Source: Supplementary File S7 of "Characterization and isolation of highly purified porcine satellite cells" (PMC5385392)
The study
The authors look for surface markers of pig satellite cells (skeletal muscle stem cells), sort these cells from pig muscle by flow cytometry, and test how they grow and differentiate in culture and after transplantation into mice.

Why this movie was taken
It belongs to the tests of differentiation in culture. Pig satellite cells were switched to differentiation medium (DMEM with 0.4% Ultroser G, containing calcium) for 6 days, with a medium change at day 4, to form myotubes (multinucleated muscle cells made by fusion). The view is greyscale transmitted light, apparently phase contrast, with no fluorescent marker. There is one field, not two conditions: in the first frame its left and right halves appear swapped, with a vertical seam, probably a video artefact. No clock is printed, and the frame interval and playback speed are not stated. The scale bar reads "100 pixel", with no physical size given. The age of the donor pig and the passage number are not stated for this movie.

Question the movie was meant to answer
What do the differentiated cells do over the clip, if anything, and is any movement local or shared across the field?

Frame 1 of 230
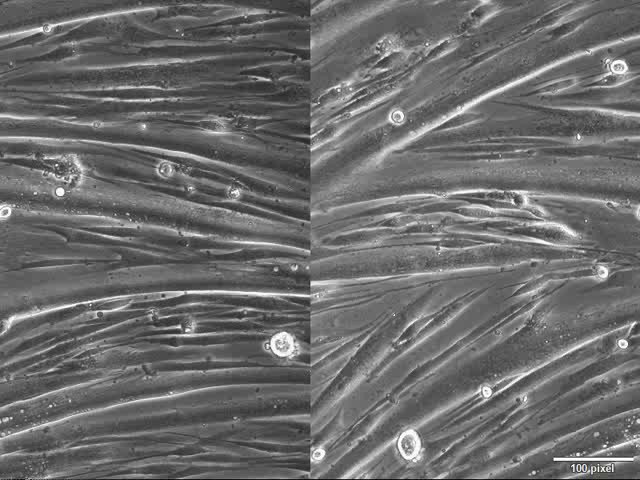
Satellite cells, the stem cells of skeletal muscle, have here been pushed from proliferation into differentiation. In such cultures, myoblasts normally leave the cell cycle, align and fuse, so that many nuclei come to share one cytoplasm, and the myotube then assembles actin and myosin into sarcomeres. Once its membrane is excitable, a depolarization triggers calcium release from the sarcoplasmic reticulum, and the sarcomeres shorten. Cultured myotubes can do this spontaneously, without nerve.

Fusion appears well advanced: broad myotubes with granular cytoplasm run across much of the field, their thick edges producing bright phase halos, and neighbours lie parallel in bundles. Thin spindle-shaped cells fill the spaces between them and are probably unfused myoblasts or very slender myotubes; without a marker I cannot tell which. The scattered round, refractile cells are probably dying or loosely attached. Neither nuclei nor striations can be resolved clearly, so sarcomere maturity remains open, and the abrupt change of cell direction at the seam is an artefact, not a tissue boundary.

One frame cannot show contraction. The test is whether myotubes shorten, and whether each acts as its own electrical unit or neighbours move together, through electrical coupling or simply by pulling on each other.

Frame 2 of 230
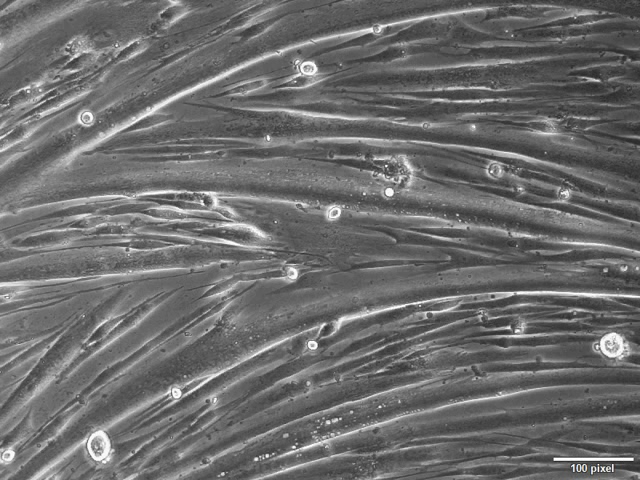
The long upper myotube and the broad central one appear to be relaxing from a shortening as the clip opens. The large rearrangement is only the swapped halves returning to their proper places. Once that is allowed for, nearby unattached cells and debris agree closely between the two frames, but the rounded cells riding on these two myotubes move back outward from their middles. Calcium is probably being pumped back into the sarcoplasmic reticulum, letting elastic adhesions restore length. The shifts are tiny and frame 1 is distorted, so one pair of frames makes this likely but not secure; the large lower myotube shows no such change.

The restored field reveals the architecture better. Several broad myotubes run unbroken across much of the view, curving and fanning apart, with thin cells tapering into the wedges between them. Such length and breadth probably reflect many fusion events among aligned myoblasts. Bundled neighbours lie in close contact, so one shortening myotube could drag others passively. Shared movement alone would not prove electrical coupling; its timing and each cell's own shortening would matter.

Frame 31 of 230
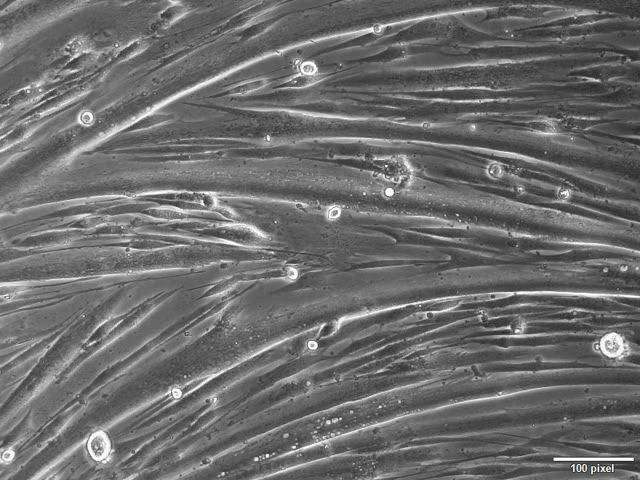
The myotubes are already twitching, each by a very small amount. The long upper myotube shortens at frames 11 and 22: the rounded cells near its two ends move toward each other within one or two frames, hold for about three, then drift apart over roughly eight. That asymmetry suits fast calcium release and slower reuptake by the sarcoplasmic reticulum. The broad central myotube shortens at the same moments, with features far apart along it converging. Both sites shorten, so one is not simply dragging the other.

Other myotubes follow their own timing. In the lower bundle, the myotube carrying rows of refractile droplets twitches at frames 5, 11, 19 and 27, its droplets sliding together along the fibre. The large lower myotube fires once, at frame 27, and is partly relaxed at frame 31. The tapered cells in the wedges do not move, so force reaches them barely, if at all.

Shortening along the upper myotube is only about half a percent, so adhesions probably hold these contractions nearly isometric. In other pig cultures grown in Ultroser G, spontaneous myotube contraction was also frequent (PMC4574010).

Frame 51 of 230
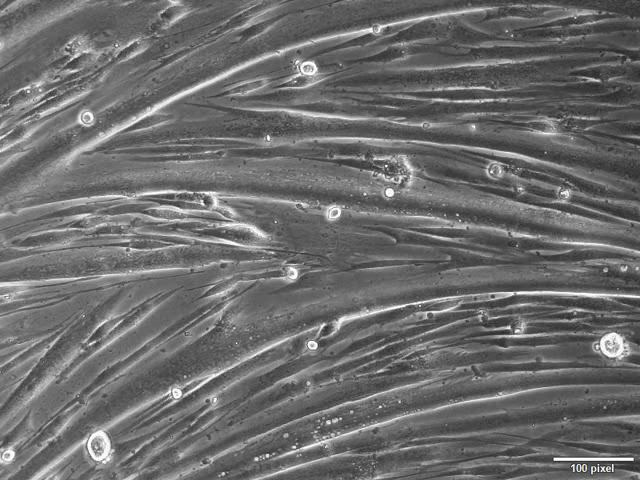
Three sets of myotubes keep twitching on separate schedules. The long upper and broad central myotubes shorten together at frames 34 and 51. Frame 51 therefore catches them contracted: the small rounded cell on the upper myotube's edge has been carried toward the fibre's middle, the rounded cell near its other end has moved to meet it, and the thick edge has shifted sideways toward the inside of its curve.

The large lower myotube contracts at frames 40 and 47, the second twitch arriving before it has fully relaxed from the first. Its own spontaneous depolarizations probably come in irregular clusters. The droplet-bearing myotube in the lower bundle fires at frames 34, 41 and 49, at fairly even spacing.

The upper and central pair stays in step to within about one frame, while the other two contract at other times in most cases. That is what several separate excitable units would give, and not one wave crossing the culture. The slender cells in the wedges hold still throughout, so they are neither contracting nor visibly pulled.

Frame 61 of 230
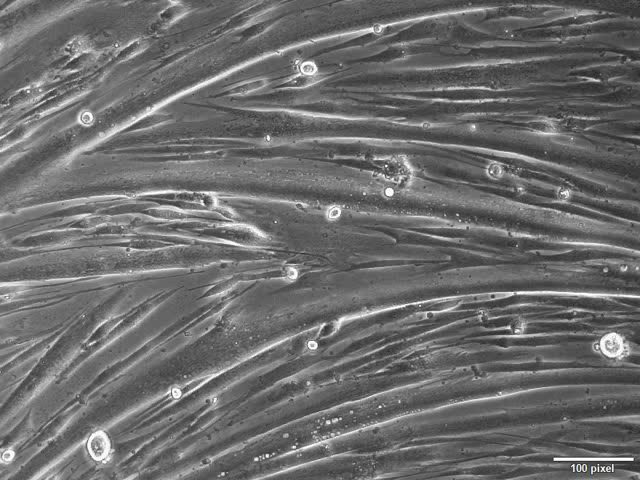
The long upper and broad central myotubes relax from their twitch and are back at rest by frame 61. They stay shortened for about three frames after frame 51, then the rounded cells near the upper myotube's two ends move apart again, quickly at first and then slowly. Falling calcium probably lets cross-bridges detach, and stretched adhesions and passive elasticity return the fibre to length.

The large lower myotube also finishes relaxing, without a new contraction. In the lower bundle, the droplet-bearing myotube twitches once, at frame 57, while the upper pair is still lengthening. A unit contracting as another relaxes argues against one pacemaker driving the whole field.

The bright cell cluster just below the upper myotube and the tapered cells beneath the central one keep their places during both the twitch and the relaxation. Mechanical spread is therefore confined to cells attached directly to a contracting myotube, which fits force taken up mainly by the myotube's own adhesions.

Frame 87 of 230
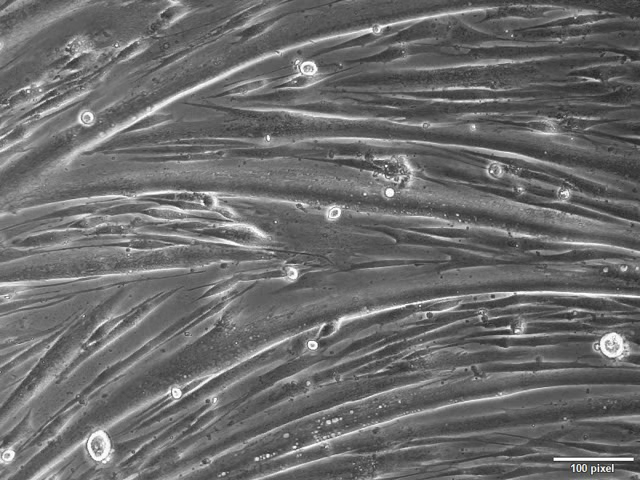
All three contractile units are active, at different rates. The long upper and broad central myotubes twitch together at frames 65 and 87, with an unusually long rest between, and frame 87 catches them fully shortened: the rounded cells near the upper myotube's ends have moved toward each other. The large lower myotube contracts once, at frame 76, when the upper pair is at rest.

In the lower bundle, the droplet-bearing myotube fires at frames 68, 79 and 86. Its droplets all slide the same way along the fibre, but those nearer its lower end travel farther, so the row is compressed. That gradient means the myotube shortens along this stretch and is not simply being towed.

The droplet myotube and the upper pair happen to contract almost together near frames 86 and 87, yet not at 65 or 79. Such loose coincidence is expected when units with different intervals run side by side. The rests probably reflect each membrane drifting back toward threshold on its own.

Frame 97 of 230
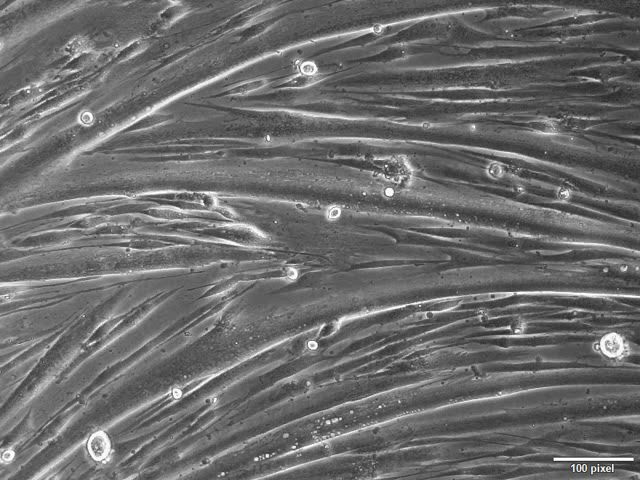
The large lower myotube twitches twice, at frames 88 and 97, and is shortened at frame 97. The rounded cells attached to its lower part move along it toward its middle while its edge farther up moves the other way, and the small dark cell body tucked against the edge is pulled along. This is active shortening with passive drag on an attached cell; the free rounded cell just beside that body hardly moves.

The long upper and broad central myotubes relax over the same period and are at rest by frame 97. In the lower bundle, the droplet-bearing myotube fires once, at frame 92, so it contracts between the two lower-myotube twitches.

The first lower-myotube twitch began one frame after the upper pair fired, which could suggest spread, but its second came with the upper pair silent. Transmission from one to the other is therefore not needed. The slender cells between them keep their places, so no pull is visibly carried across the gap.

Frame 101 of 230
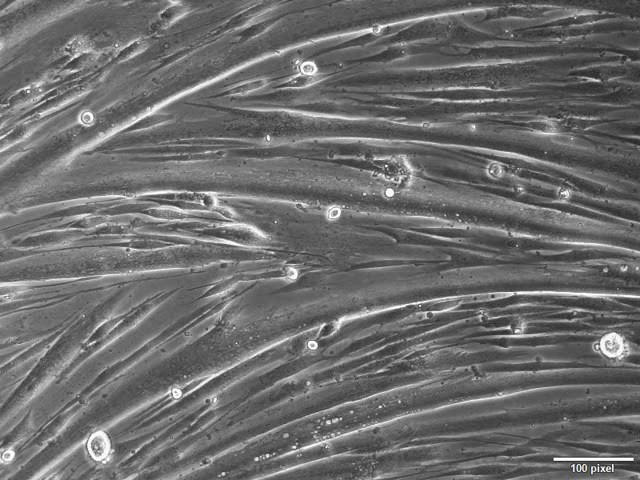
Contraction passes through all three units within a few frames, but they do not fire as one. The large lower myotube is relaxing from its twitch at frame 97, the droplet-bearing myotube in the lower bundle shortens at frame 99, and the long upper and broad central myotubes shorten together at frame 100. By frame 101 the upper pair is at full shortening, with the rounded cells near the upper myotube's ends drawn toward each other, while the droplet myotube is beginning to relax.

Because these frames are consecutive, the upper and central myotubes can be seen to start in the same frame. They also converge and run together at one side of the field, with no clear boundary between them there. They may be two arms of one branched myotube, or two fibres joined electrically; both would share a depolarization.

The slender cells and debris between the units stay in place, so the staggered firing is not explained by one fibre visibly dragging the next.

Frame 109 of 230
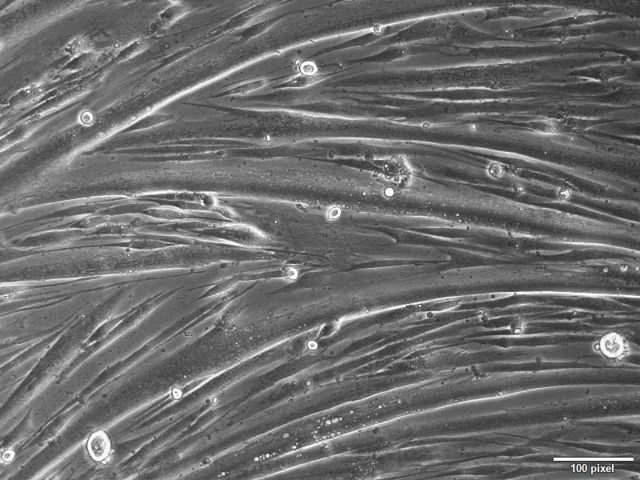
The long upper and broad central myotubes lengthen back to rest, and the large lower myotube then takes its turn, shortening at frame 109. As before, its edge shifts sideways and the rounded cells on it are carried along the fibre. In the lower bundle, the droplet-bearing myotube fires at frame 106 and is about half relaxed at frame 109.

The upper pair stays at rest while the lower myotube contracts. If these units were strongly coupled electrically, a depolarization in one should bring the other toward firing, unless that membrane was still refractory; no follower twitch appears here.

The repeated twitches in all three units now look alike each time, with similar size and shape for a given myotube. That points to an all-or-none action potential triggering a stereotyped calcium release, and not to graded, slow contraction. The slender cells bordering the contracting fibres keep their spacing.

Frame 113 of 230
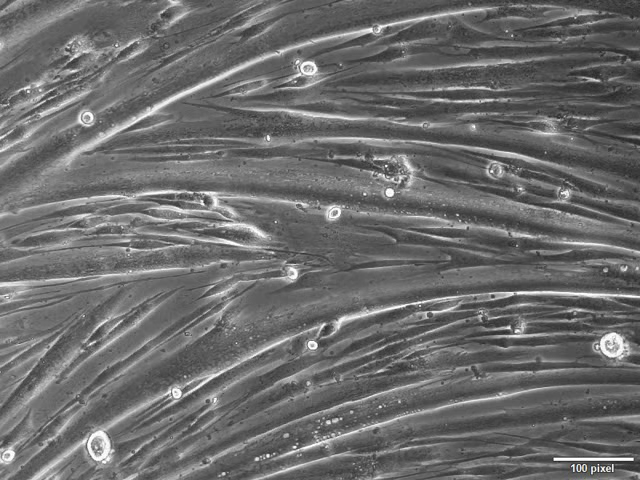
The long upper myotube shortens at frame 112 and is still contracted at frame 113. Granules on its thick edge and the rounded cells near its two ends shift toward its middle, the pattern expected of shortening and not of image drift. The broad central myotube contracts in the same frame: a round cell on it and granules much farther along move toward each other, so this fibre shortens too. Activity is thus shared between these two myotubes.

An independent twitch follows in the lower bundle, where the droplet-bearing myotube shortens at frame 113. The large lower myotube does the opposite, relaxing from its twitch at frame 109, so the field is not contracting in unison.

The rounded cell lying against the central myotube's border is tugged slightly, but the tapered cells and debris in the wedges keep their places. The shortening probably acts on sarcomeres held tightly by adhesions, which would explain why so little of it reaches neighbouring cells.

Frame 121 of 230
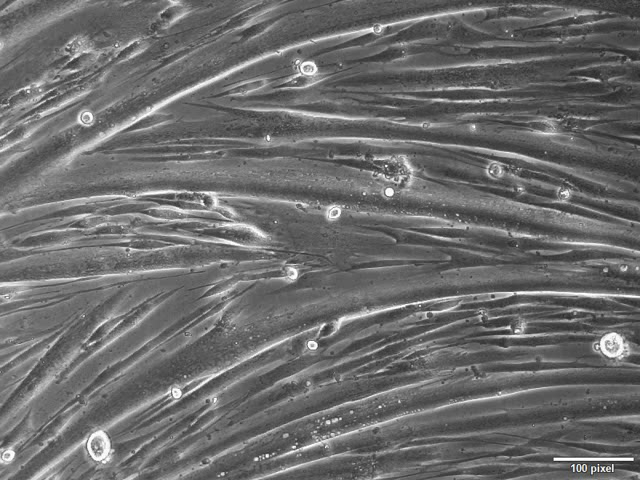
The upper and central myotubes relax together over this interval, and no unit completes a new twitch. The rounded cells near the upper myotube's two ends move apart again and its thick edge slides back, quickly at first and then ever more slowly, until the fibre is at rest by frame 121. This is the recovery from the shortening at frame 112: as the sarcoplasmic reticulum takes up calcium, force falls and adhesions return the fibre to length.

In the lower bundle, the droplets slide back along their myotube at the same time, completing its twitch of frame 113. The large lower myotube has also come back close to rest.

All three units are therefore quiet together at the end, but only because their separate intervals overlap here. The slender cells and surface debris hold their spacing, as expected if relaxation, like contraction, is taken up mainly by each fibre's own adhesions.

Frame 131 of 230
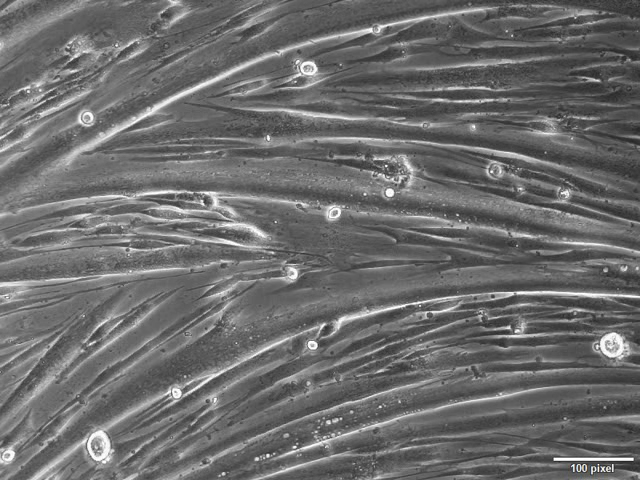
All three contractile units fire during this interval. The large lower myotube and the droplet-bearing myotube both shorten at frame 122, and the droplet myotube fires again at frame 130 without the lower one. The long upper and broad central myotubes then shorten together at frame 131, and that frame catches them contracted: the rounded cell near the upper myotube's far end has been drawn toward the middle, and the one near its other end has moved to meet it.

The shared start at frame 122 might suggest coupling between the two lower fibres, which lie in neighbouring bundles. Yet the droplet myotube has twitched many times alone, and does so again at frame 130, so chance overlap of two rhythms is sufficient.

The attached dark cell body on the large lower myotube is pulled by its twitch, but the slender cells below and the forked tips above keep their spacing. Passive spread remains limited to cells attached directly to a contracting fibre.

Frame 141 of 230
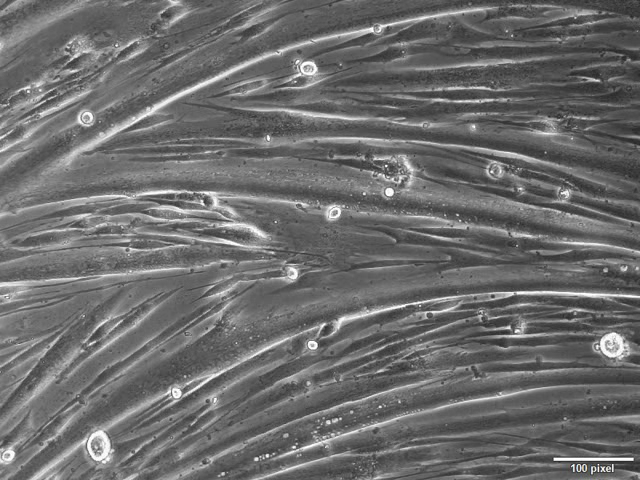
The long upper and broad central myotubes relax from the twitch of frame 131. The rounded cells near the upper myotube's two ends return outward and its thick edge slides back, while the bright cell cluster just below it stays put. Round cells and granules on the central myotube return over the same frames, so the two fibres relax together as well as shortening together.

Calcium is probably going back into the sarcoplasmic reticulum, while adhesions and passive elasticity restore the fibres' length. In the lower bundle, the droplet-bearing myotube relaxes from its own twitch, fires again at frame 137, and is already lengthening by frame 141.

The large lower myotube stays at rest while this neighbour continues at its usual pace. A pause in one unit but not another is further evidence that their excitation is independent. The wedge of tapered cells beneath the central myotube keeps its spacing.

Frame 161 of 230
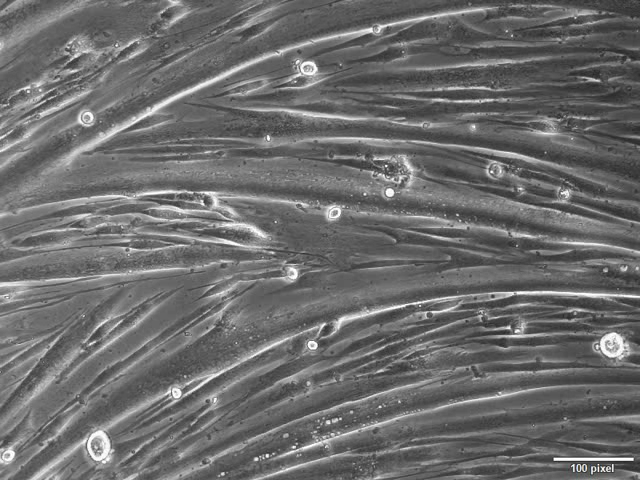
The long upper and broad central myotubes twitch together twice, at frames 147 and 161. Frame 161 catches both contracted: the rounded cells near the upper myotube's ends lie closer together, and a small round cell on the central myotube has moved along with its fibre. That shared movement is not a sign of jitter, because free cells between the two fibres stay still; it shows both fibres contracting at once.

In the lower bundle, the droplet-bearing myotube fires at frames 146 and 155, keeping its shorter interval. The large lower myotube, by contrast, remains silent throughout, although other units contract around it. Its membrane is probably resting below threshold between irregular bursts, and neighbouring activity does not bring it to fire.

The wedge of tapered cells beneath the central myotube keeps its spacing, so these cells neither shorten nor get visibly pulled.

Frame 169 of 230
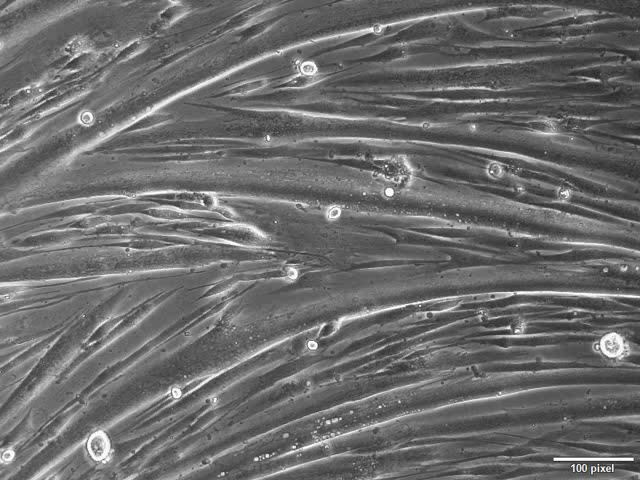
The long upper and broad central myotubes lengthen back to rest after their twitch at frame 161. The rounded cells near the upper myotube's ends move apart, the round cell on the central myotube returns with its own fibre, and the upper fibre's thick edge follows. This is relaxation shared by two fibres and not loose cells rocking, since the free cells beside them stay put.

In the lower bundle, the droplet-bearing myotube contracts once, at frame 164, while the upper pair is still shortened, and has relaxed again by frame 169. The large lower myotube remains silent, as it has for some time.

By frame 169 every unit is at rest. These brief pauses separate stereotyped twitches, so they reflect cells between depolarizations, with excitation-contraction coupling already working. The slender cells and surface debris beneath the large lower myotube keep their spacing.

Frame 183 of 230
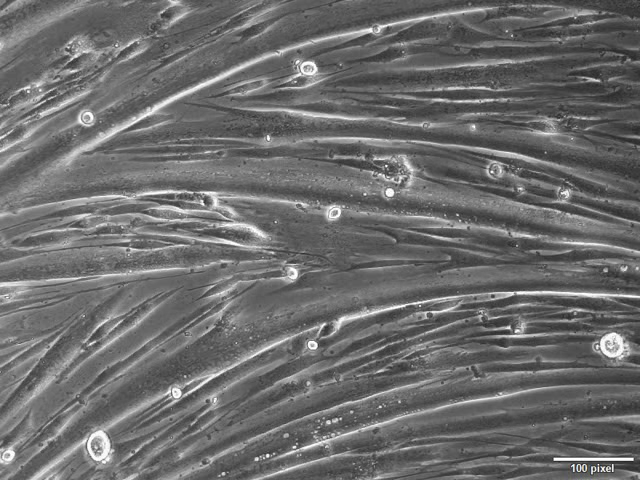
The long upper and broad central myotubes contract together at frames 171 and 183. At the end of the interval they are shortened: the small rounded cell near the upper myotube's far end steps abruptly toward the middle, and the rounded cell near its other end does approach in return, by a smaller amount. The unequal movement suggests that the fibre is held differently along its length. The abrupt step and slow return fit rapid calcium release followed by slower reuptake.

In the lower bundle, the droplet-bearing myotube fires at frames 172 and 181. Its first twitch nearly coincides with the upper pair and its second falls two frames ahead, so the order between them is not fixed. A fixed lead would be expected if one drove the other.

The large lower myotube stays silent and the wedge of tapered cells beneath the central fibre keeps its spacing, so activity reaches neither.

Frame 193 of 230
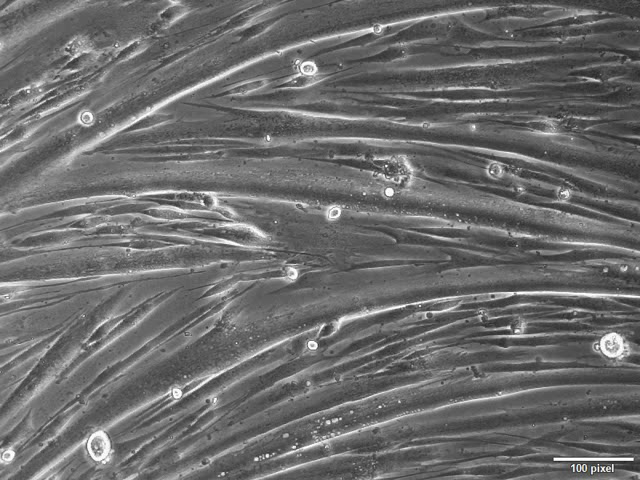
The large lower myotube contracts at frame 193, after a silence that lasted from frame 122 while the other units kept firing. Its edge shifts sideways and the attached cells are carried along it, much as in its earlier twitches, so the pause was not a loss of contractile ability. Its excitation had probably failed to reach threshold, as expected of an unstable membrane firing in irregular bursts.

The long upper and broad central myotubes meanwhile relax from their twitch at frame 183 and are at rest when the lower myotube fires. The rounded cells near the upper myotube's ends move apart as the fibre lengthens. In the lower bundle, the droplet-bearing myotube shortens once, at frame 189, its droplets sliding along the fibre and back.

The slender cells beneath the large lower myotube keep their spacing even as it contracts, so its pull is held mainly by its own adhesions.

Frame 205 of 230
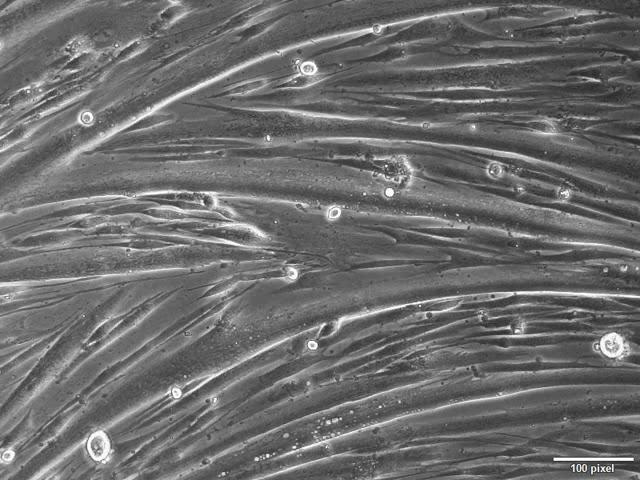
The upper and central myotubes contract together at frame 194, one frame after the large lower myotube fired, then relax over the following frames while the lower myotube relaxes as well. The rounded cells near the upper myotube's ends move together and apart again, and the small dark cell body tucked against the lower myotube returns with its fibre. By frame 205 the lower myotube is at rest, and the upper pair is just beginning to move again.

The one-frame delay could mean spread from one unit to the other, but these two have more often fired far apart, so one close pairing is weak evidence for coupling.

In the lower bundle, the droplet-bearing myotube twitches at frames 196 and 202, its interval still the shortest of the three. The round cell beside the dark cell body hardly moves, so each unit still pulls visibly only on cells attached to it.

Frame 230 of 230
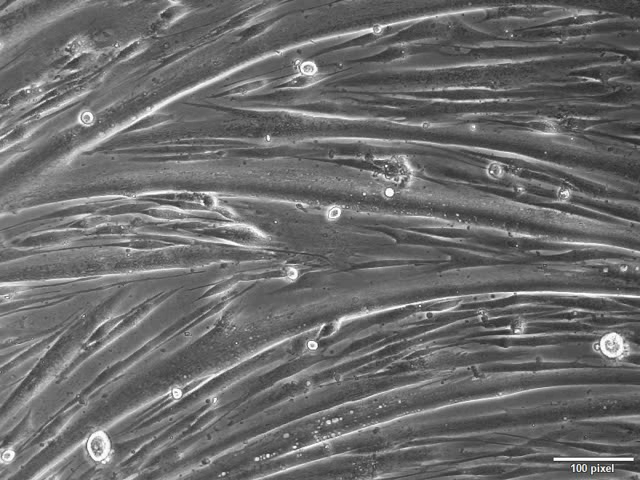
The myotubes end the clip still twitching. The long upper and broad central myotubes shorten together at frames 206, 215 and 226, the large lower myotube at frames 206 and 227, and the droplet-bearing myotube at frames 209, 220 and 230. At frame 230 the upper pair is relaxing while the lower and droplet myotubes are contracted. The slender cells in the wedges keep their places, and no cell visibly crawls between fibres.

Over the whole movie, activity is local, with one shared group. The upper and central myotubes contract in step 17 times, the lower myotube 11 times and the droplet myotube 29 times, and coincidences between these three units are no more frequent than chance would give. The membrane, calcium release and sarcomeres are therefore probably working in each. The upper and central fibres share excitation, through one branched cytoplasm or electrical coupling; calcium imaging with a gap-junction blocker would help to tell which.

